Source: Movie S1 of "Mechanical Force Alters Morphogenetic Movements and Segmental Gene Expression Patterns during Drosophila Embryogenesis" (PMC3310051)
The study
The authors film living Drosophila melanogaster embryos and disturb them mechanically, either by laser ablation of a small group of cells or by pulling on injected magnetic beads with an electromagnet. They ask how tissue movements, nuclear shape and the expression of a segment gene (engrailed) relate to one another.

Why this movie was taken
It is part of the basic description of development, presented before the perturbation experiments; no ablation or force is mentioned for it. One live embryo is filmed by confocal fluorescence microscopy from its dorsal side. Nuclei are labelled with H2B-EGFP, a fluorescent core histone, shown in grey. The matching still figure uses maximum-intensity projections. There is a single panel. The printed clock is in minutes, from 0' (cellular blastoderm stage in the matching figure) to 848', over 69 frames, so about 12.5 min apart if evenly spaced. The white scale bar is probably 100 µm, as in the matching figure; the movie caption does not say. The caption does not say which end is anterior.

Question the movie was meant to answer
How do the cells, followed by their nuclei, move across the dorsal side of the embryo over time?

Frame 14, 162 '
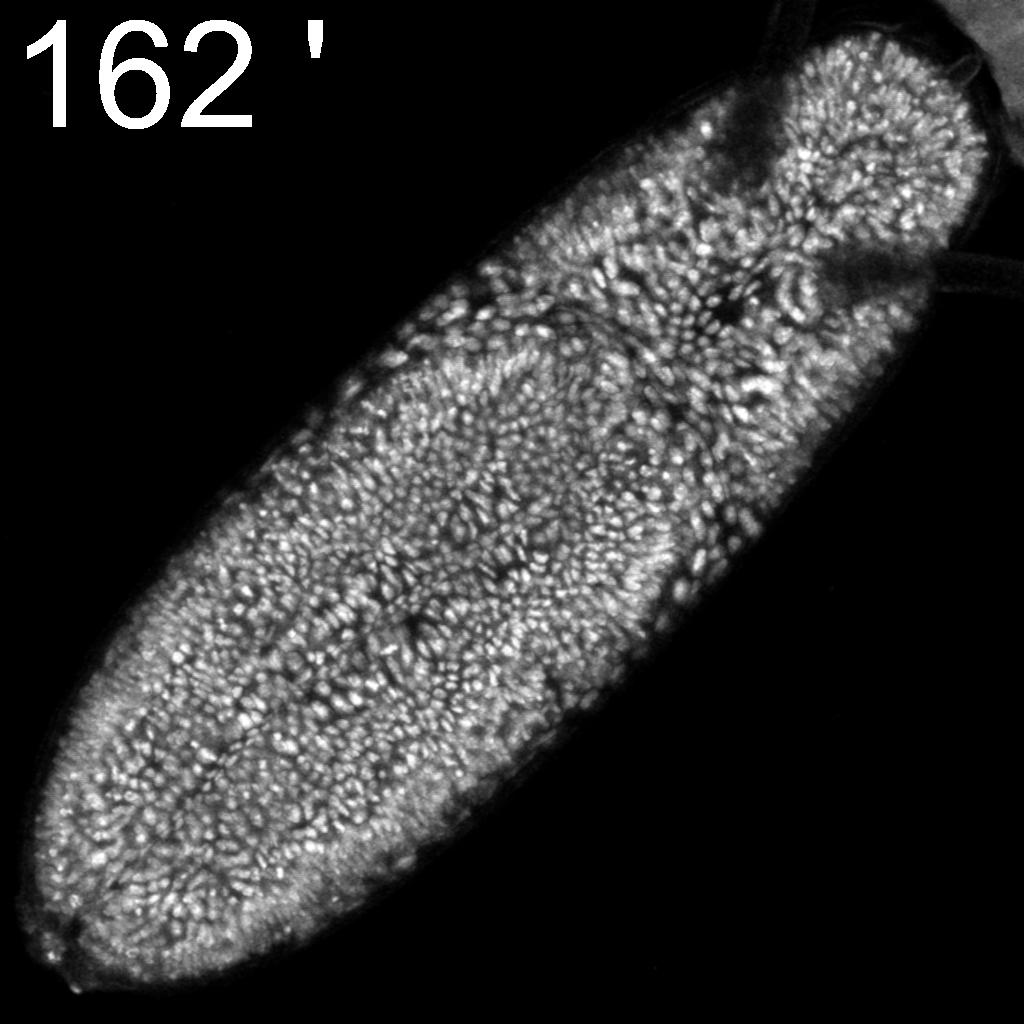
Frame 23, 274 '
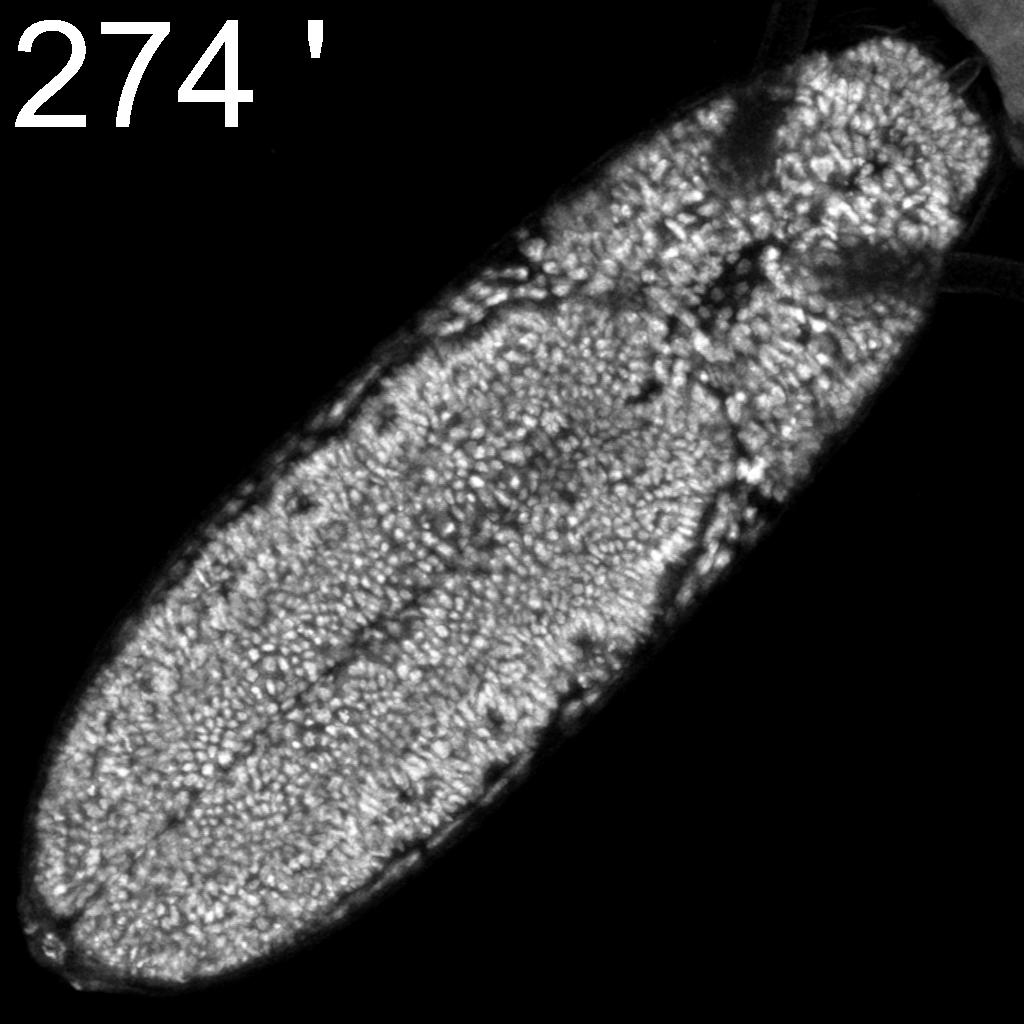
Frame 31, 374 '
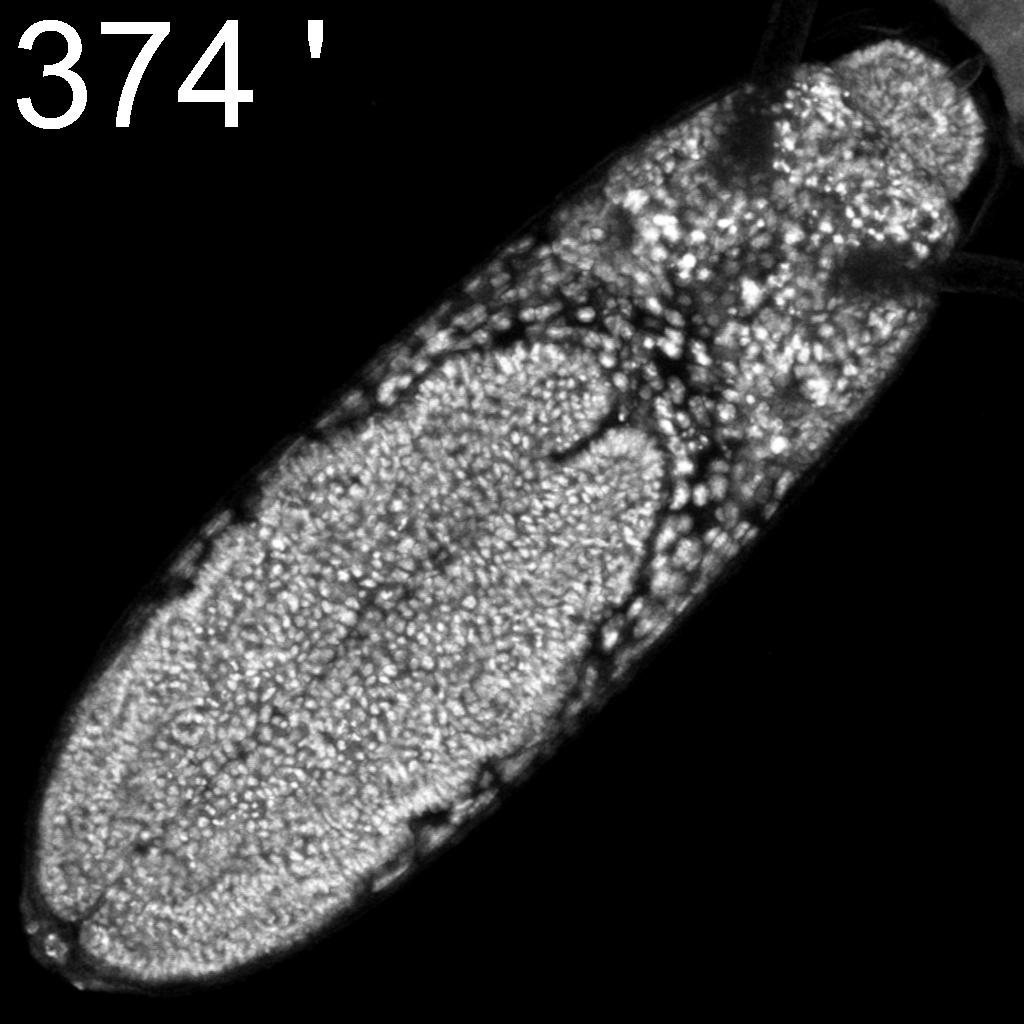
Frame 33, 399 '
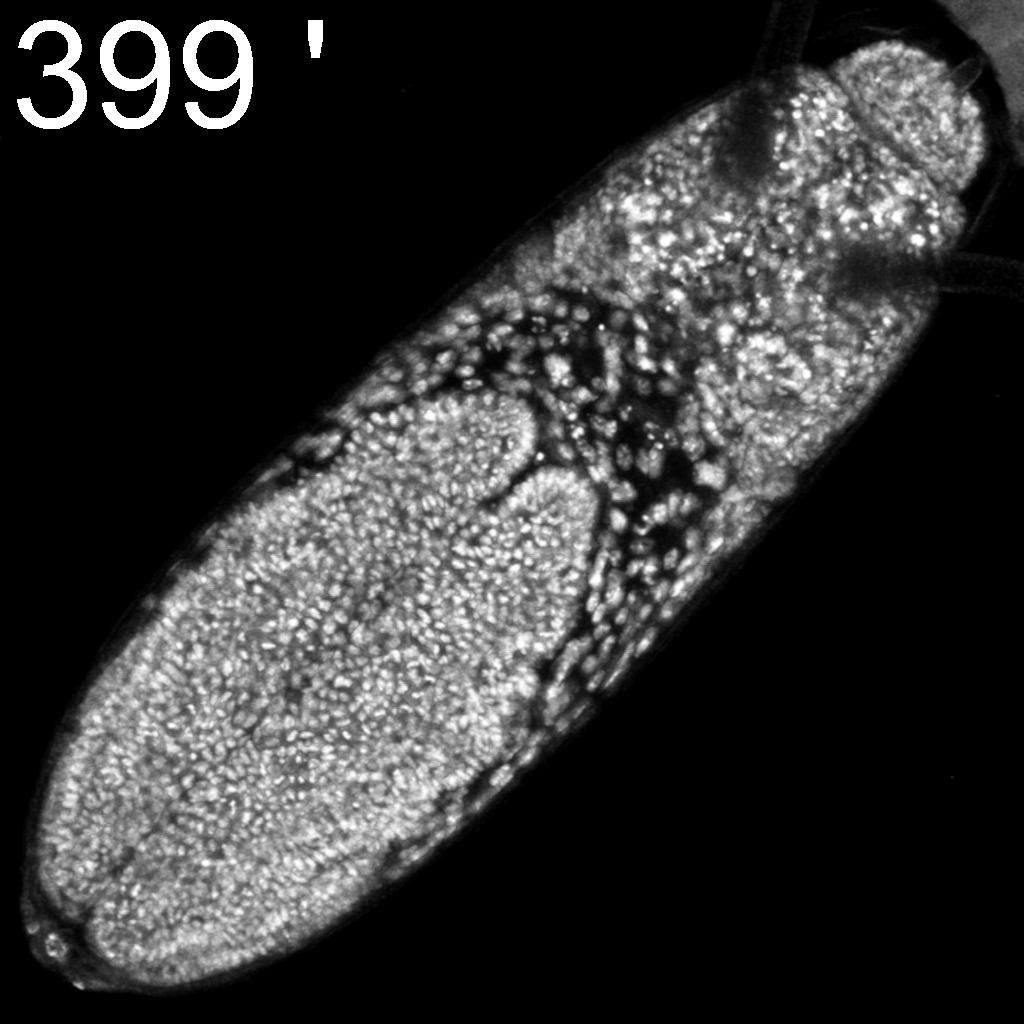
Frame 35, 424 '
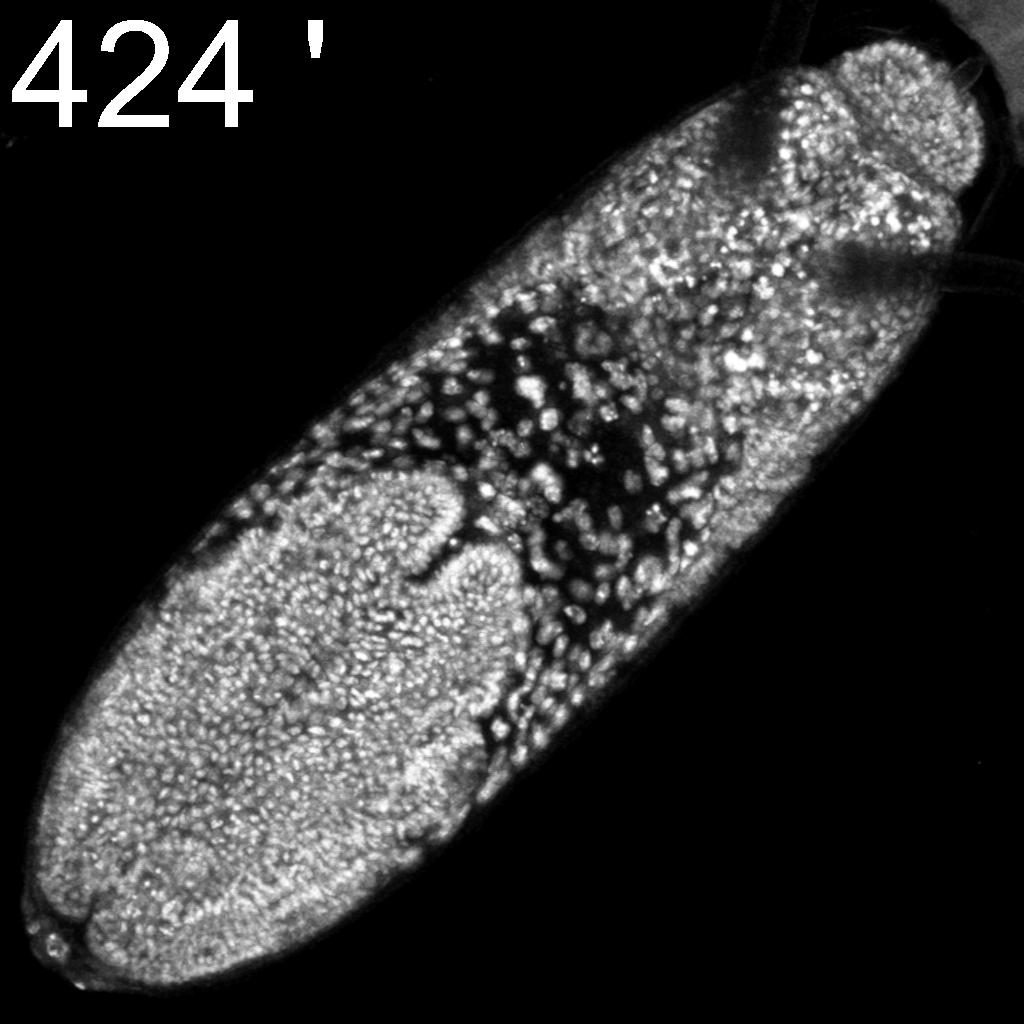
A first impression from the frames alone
Retraction begins in the trunk well before the tail tip moves. In the frames, tissue near the posterior pole slides back from about 212', while the tip holds until about 299-311'. The band between them must therefore lengthen, rotate around the pole or change depth for nearly 90 min. Retraction is often described as one movement of the whole band. In other work, lateral amnioserosa pulls on the crook of the band, which could start movement there, but attachment of the tip to overlying amnioserosa could also hold it back. Probable tracheal pits appear in the same interval, so segmental remodelling could contribute. The cause is a guess.

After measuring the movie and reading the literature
Fly trunk slides back before the tail tip
In one filmed fly embryo, tissue folded onto the back near the rear end began sliding rearward about one and a half to two hours before the tail tip clearly followed, so the tissue between them was stretched.

This rests on one embryo, seen only from its dorsal side. The tests that would settle it (ventral or 3D tracks, more embryos, cuts to the amnioserosa) cannot be run here.

A fly embryo drives its trunk round the rear pole and along its back, then pulls it out again. Progress is usually read from the tail tip. The question was whether trunk near the pole moves back before the tip.

It does in this embryo. I rotated the movie along the body axis and measured flow by averaging correlation maps; synthetic shifts were recovered exactly. Posterior dorsal tissue stops moving headward near 181' and slides rearward from about 190', at 5-10 px (2-4 um) per frame. In ten of ten intervals from 193' to 306' it moves back faster than tissue inside the tail (x=770), which first still moves forward and from 231' to 281' creeps back only 1-2 px per frame. At the tip margin (x=820) motion is forward in ten of ten, but that window may include tissue beyond the tip, so I claim only that the tip roughly holds, as the first reader said. Pole-side onset precedes the tip margin in three of three bands, by 125-160 min, although onsets in between are not strictly ordered. Pits, probably tracheal, agree by eye.

Pole debris stays put and left and right agree, so this is neither drift nor rolling. Between frames 18 and 26 the tissue between the tracked points lengthens by 14-18%. A faster phase from about 281-293' also begins near the pole and reaches the tip 40-50 min later.

Is the early slide retraction? I favour that (about 60%), because it runs into retraction without a pause. Against it, stretch of about 10 %/h already existed at frames 16-17 and fell before rising again, so continued convergent extension about a stationary point is a serious rival (about 30%). Tissue narrows toward the midline near x=330, partly from the egg's taper, but some narrowing also occurs elsewhere. Cause is untested; a review describes amnioserosa pulling on the bend and bridging over the tail.

The source paper plots only front position, which peaks near 300', and tracks nuclei only in extension. None of the four other movies could test it. I found no paper reporting the regional delay, but the specialist retraction papers were not retrieved, so novelty is weakly supported.

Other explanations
1. Late convergent extension about a stationary point, so the early backward motion is elongation, not the start of retraction (about 30%). For: strain is already ~10 %/h at frames 16-17 and falls to 6 %/h at frames 19-22, i.e. the early slide starts within an existing stretch; medial convergence near x=330. Against: strain rises to 15-17 %/h just before the tip turns, and the slide runs into retraction without a pause. Not separable without the ventral side.
2. Segmental remodelling, pits or divisions as main cause (about 5%). Pits appear in the same interval but are carried by the graded flow; nuclear density is roughly constant or rises slightly, a crude count that gives no sign of simple thinning.
3. Drift, roll or focal change (about 5%). Static debris and left-right agreement exclude drift and roll. Projection at the pole could distort x<150, but hardly x=270-470.

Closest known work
Nearest opened: PMC9574642 (review, passages): lateral amnioserosa pulls on the crook and a dorsal bridge contacts the tail end. Same anatomy and candidate forces; what is left as new is the regional timing (pole before tip) and the measured stretch, in one embryo.
PMC3310051 (source, opened in passages): front plateau then fall; no trunk motion.
PMC13060839 (passages): posterior band narrowed and elongated in extension, not before retraction.
PMC6945037 (passages): hindsight mutants fail retraction; end-state scoring.
PMC4636290 (search opening only): AP cell-elongation gradient in extension.
Specialist retraction papers, e.g. Lamka and Lipshitz 1999 (cited), were not opened or returned by searches, so they may already contain this.

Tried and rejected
Single-pair block matching alone was too noisy posteriorly before ~f20; replaced by ensemble correlation. Automatic edge positions were uninformative because the edges lie outside the crop. The second shadow shifts by up to 8 px vertically and was not used as a drift reference. Medial strain was not estimable at 3 of 4 positions in frames 14-17 and at 1 of 4 in two later sets. Nuclear density was too crude for area conservation. My first claim that the tip itself still advances was withdrawn: the x=820 window may include tissue beyond the tip.

